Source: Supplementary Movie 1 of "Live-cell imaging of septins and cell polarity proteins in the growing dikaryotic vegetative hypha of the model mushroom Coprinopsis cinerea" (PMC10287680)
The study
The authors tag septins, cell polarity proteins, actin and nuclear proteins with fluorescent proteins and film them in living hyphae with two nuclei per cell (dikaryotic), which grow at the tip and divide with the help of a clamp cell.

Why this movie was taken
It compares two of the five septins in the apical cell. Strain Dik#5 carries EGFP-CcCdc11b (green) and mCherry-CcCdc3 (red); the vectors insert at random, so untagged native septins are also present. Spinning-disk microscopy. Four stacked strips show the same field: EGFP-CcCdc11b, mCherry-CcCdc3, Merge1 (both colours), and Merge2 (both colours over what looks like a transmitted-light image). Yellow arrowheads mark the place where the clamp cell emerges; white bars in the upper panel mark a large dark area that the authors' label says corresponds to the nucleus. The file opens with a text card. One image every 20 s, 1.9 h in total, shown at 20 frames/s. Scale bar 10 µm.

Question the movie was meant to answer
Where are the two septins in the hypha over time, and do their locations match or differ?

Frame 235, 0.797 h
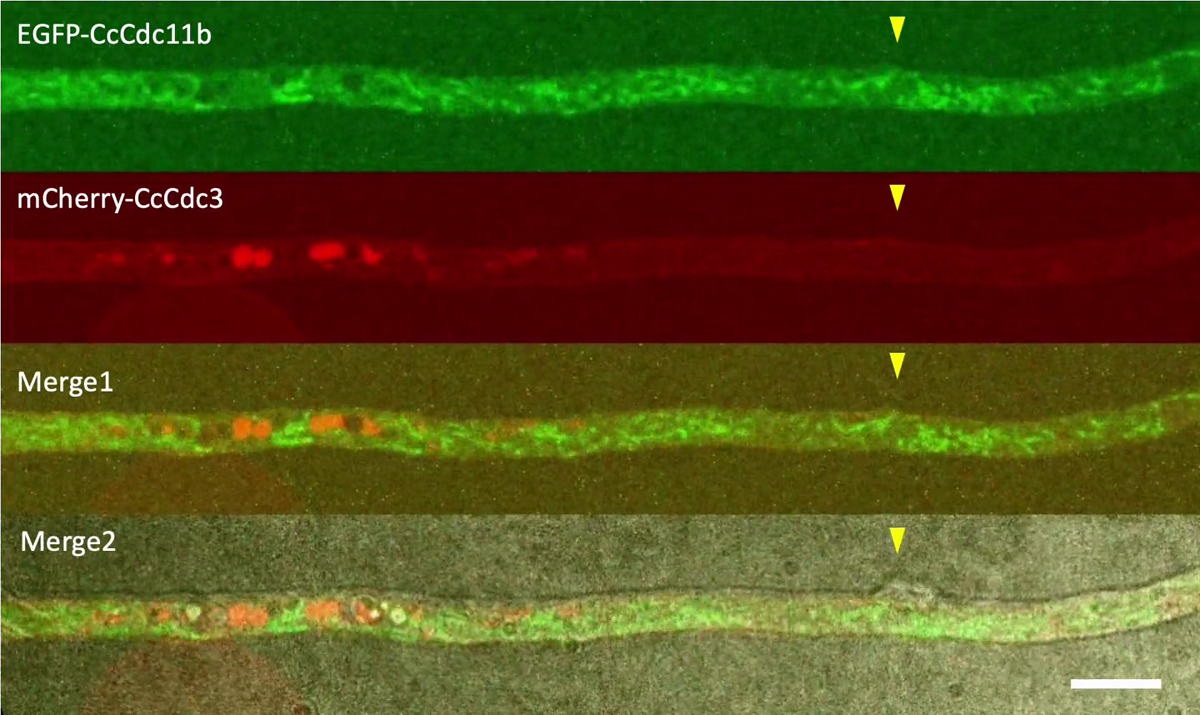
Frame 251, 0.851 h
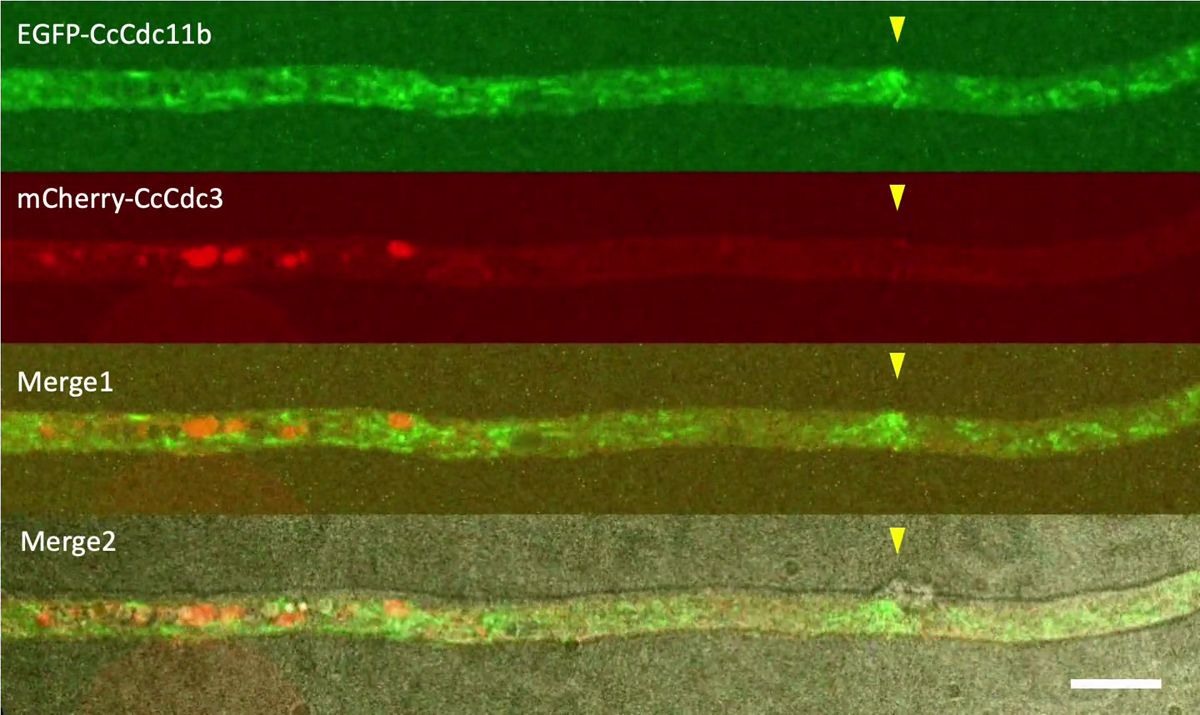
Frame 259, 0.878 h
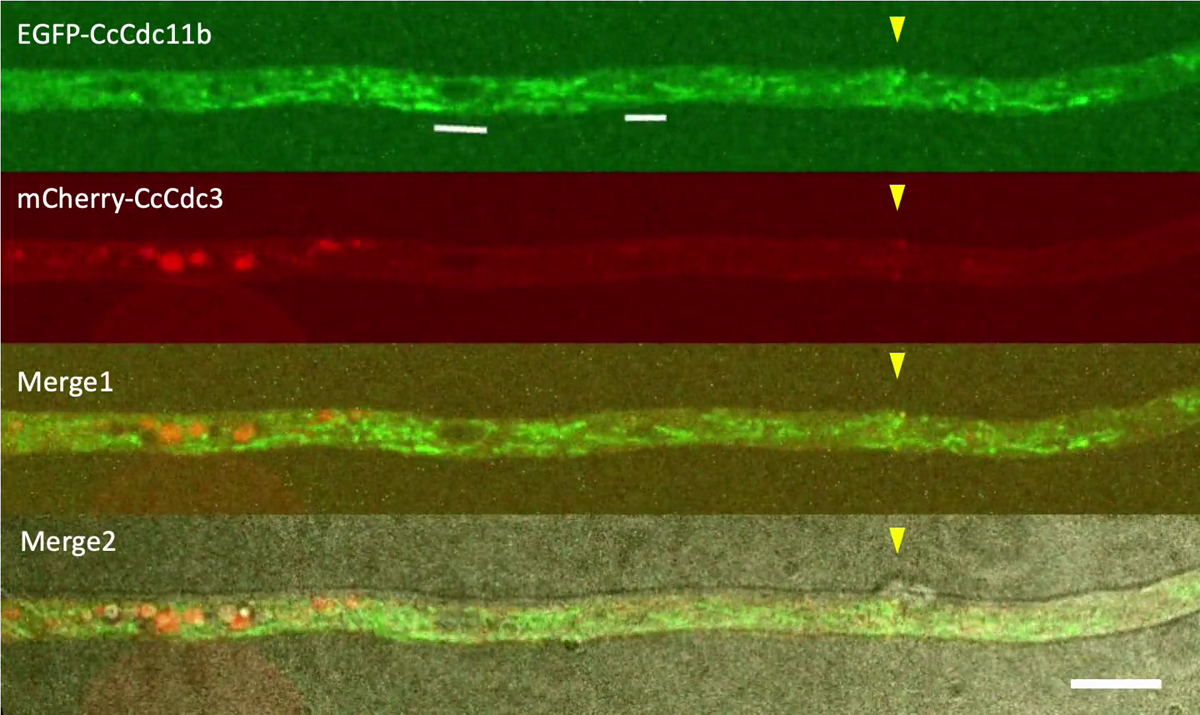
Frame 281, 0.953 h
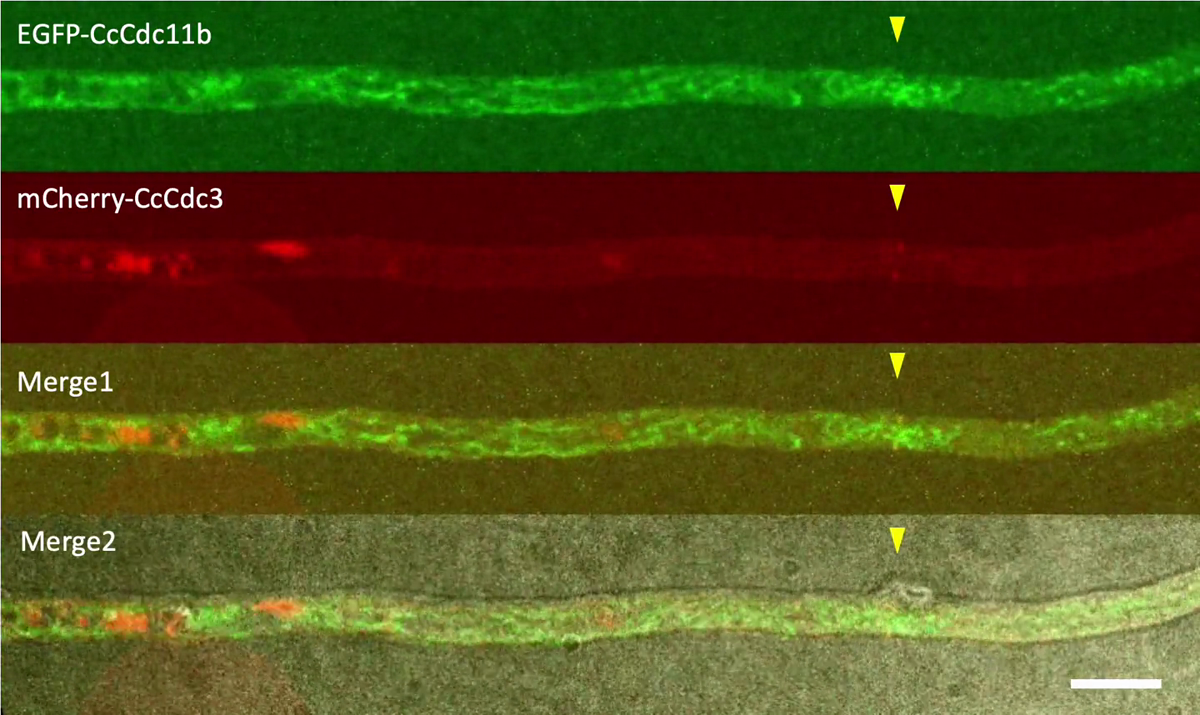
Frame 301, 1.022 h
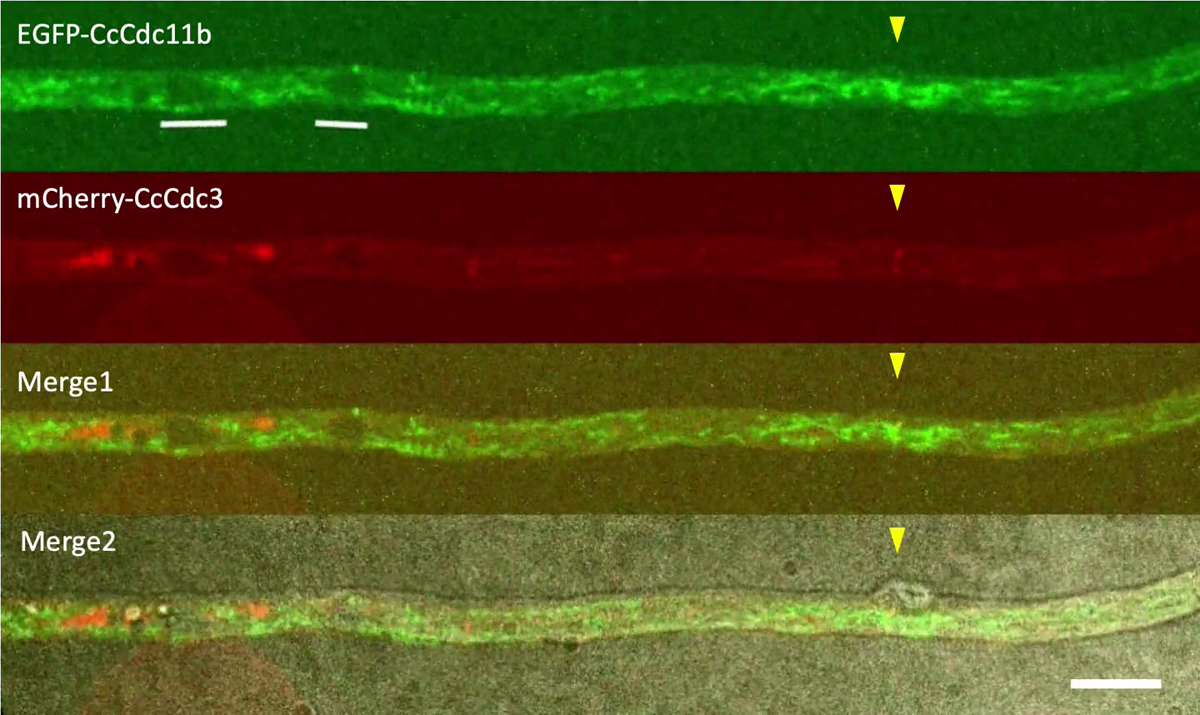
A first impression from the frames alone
CcCdc11b changes from puncta and haze to a lasting network of long streaks around presumed mitotic entry, without matching CcCdc3. Seen: the same stretch of apical cytoplasm is mostly smooth, with round holes and a few streaks, at 0.650 h. It is clearly streaked by 0.759 h, about when the nuclear region fills with CcCdc11b. The streaks lengthen, branch or curve, and reorganise until the end, with no comparable CcCdc3. Known: fungal septins can form more than one type of polymer, and subunits of a shared complex usually co-localise. Inference: a cell-cycle switch could form a CcCdc11b polymer poor in CcCdc3, or place CcCdc11b on mitochondria, ER or microtubules. Streaks near the nuclei from about 0.27 h show that the structure is not purely mitotic. Distance from the advancing tip is a confound.

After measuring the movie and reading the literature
Septin streaks begin behind the growing tip
In the one mushroom hypha filmed, the septin CcCdc11b forms long streaks that its tagged partner CcCdc3 does not show; the border where they begin moves forward at about the speed of the growing tip, so a switch at nuclear division is not needed to explain it, and the authors already describe these tubular structures.

What could not be tested comes first: there is one hypha, one division and one movie of CcCdc11b, with no organelle or DNA marker, no tag swap and no free-EGFP control. Cause and identity of the streaks are therefore open.

The streaks themselves are real. EGFP-CcCdc11b begins as haze and puncta and becomes lines several micrometres long. Their 90th-percentile length in the apical cell rises from about 2 µm to about 6 µm after 0.87 h, then mostly falls back. They have no detectable match in tagged CcCdc3: red texture at the streaks equals time-shuffled red, with sensitivity to about a tenth of a shared texture, whereas CcCdc10 and CcCdc12 in Movie 2 correlate in 8 of 8 frames. By eye, the other 2 of 2 septin movies lack comparable late streaks. A simple contrast number does not show this difference cleanly, because CcCdc11a contrast rises as it bleaches.

The proposed timing is not supported as the cause of the onset. The nuclear region fills at 0.70-0.77 h. The border of streaking is oblique and moves at 721-854 px/h, against 843 px/h for the tip. 4 of 6 windows barely change at filling; the 2 nearest the tip rise as the border reaches them. Streaks of 5-7 µm are present behind the division site in the first 0.2 h. The first reader named distance from the tip as a confound, and it is the likeliest main factor.

Several measurements go the other way. At the highest threshold 4 of 17 positions start near filling; a fit with time and position is slightly better than one with distance and position; the un-normalised ridge follows time more than distance. At fixed distance contrast rises after 0.7 h, and streak length steps up between 0.73 and 0.87 h in the apical but not the subapical window. Fading haze, nuclei and an extrapolated tip weaken these, but a later boost by the cell cycle stays possible; I give it 0.2, and position as the main cause 0.7.

The source paper already states the core: puncta ahead of the nuclei, a change into tubular particles, more of them behind the nuclei, and possible association with mitochondria or ER. Fig. 1 and Fig. 6 do not show the tubules. Fibres seen with one septin only are known in Ustilago.

Verdict: genuine and already reported; the mitotic-switch reading is not supported.

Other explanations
1) Cell-cycle switch at mitotic entry. For: 2 of 6 windows rise across filling; 4 of 17 positions cross the highest threshold near it; contrast at fixed distance rises after 0.7 h; length steps up in the apical window but not in the subapical one. Against: streaks predate filling, 4 of 6 windows barely change, and low-threshold onset advances at tip speed. As cause of the first onset: 0.08. As a later boost on top of position: 0.2.

2) A CcCdc11b polymer poor in CcCdc3. For: no shared texture; Ustilago Sep4-only fibres. Against: untagged CcCdc3 is present and would be invisible; weak mCherry incorporation would look the same. 0.25.

3) Tag or over-expression product. Random insertion with native protein present; ectopic tag-induced septin structures in fission yeast (abstracts only). Untested. 0.2, overlapping with 2.

4) Display, bleaching or haze loss. Inflates late normalised contrast but cannot make the lines. 0.05 as the full explanation.

5) Autofluorescence or generic EGFP on organelles. 2 of 2 other EGFP-septin movies lack such late streaks; no free-EGFP control exists. 0.05.

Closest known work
PMC10287680 (opened, the source): nearest. Same movie, puncta-to-tubule change, difference from other septins, organelle suggestion and position behind the nuclei. Left as new: only the measured moving border and a limit on shared CcCdc3 texture, in one hypha.

PMC2946335 (opened, passages; Ustilago maydis): long fibres seen only with GFP-Sep4, independent of actin and microtubules. Same: one septin in long streaks in a basidiomycete. Different: cortical, Cdc10-type subunit, yeast form, and the fibres require the other septins.

PMC3963935 (opened, passages; Aspergillus nidulans): distinct septin heteropolymers coexist, with bars and filaments. Different: cortical, no subapical tubules.

PMC12714344, PMC12132285 (abstracts only): tag-dependent ectopic septin structures in fission yeast. PMC6361201 (abstract only): starvation-induced Spn3 filament in a mutant.

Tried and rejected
The first ridge run gave no output and was redone. The long/short ridge ratio was uninformative. The red-noise estimate at x100-700 was spoiled by the text label and its zero red contrast discarded. Movie 3 red-green correlation (0.07-0.23) was discarded as a control because the best row shift hit the search limit in every frame. In a check the Movie 2 red strip was misplaced, Movie 9 was noise-limited, and Movie 3 CcCdc11a contrast rose from 0.13 to 0.21 as it bleached, into the range of CcCdc11b (0.20-0.23): this contrast metric is therefore not specific to streaks at low signal, and specificity rests on the images and on the red-green test. The raw R2 comparison with un-normalised ridge went against distance. All 40 calls are used, so no further test could be run.

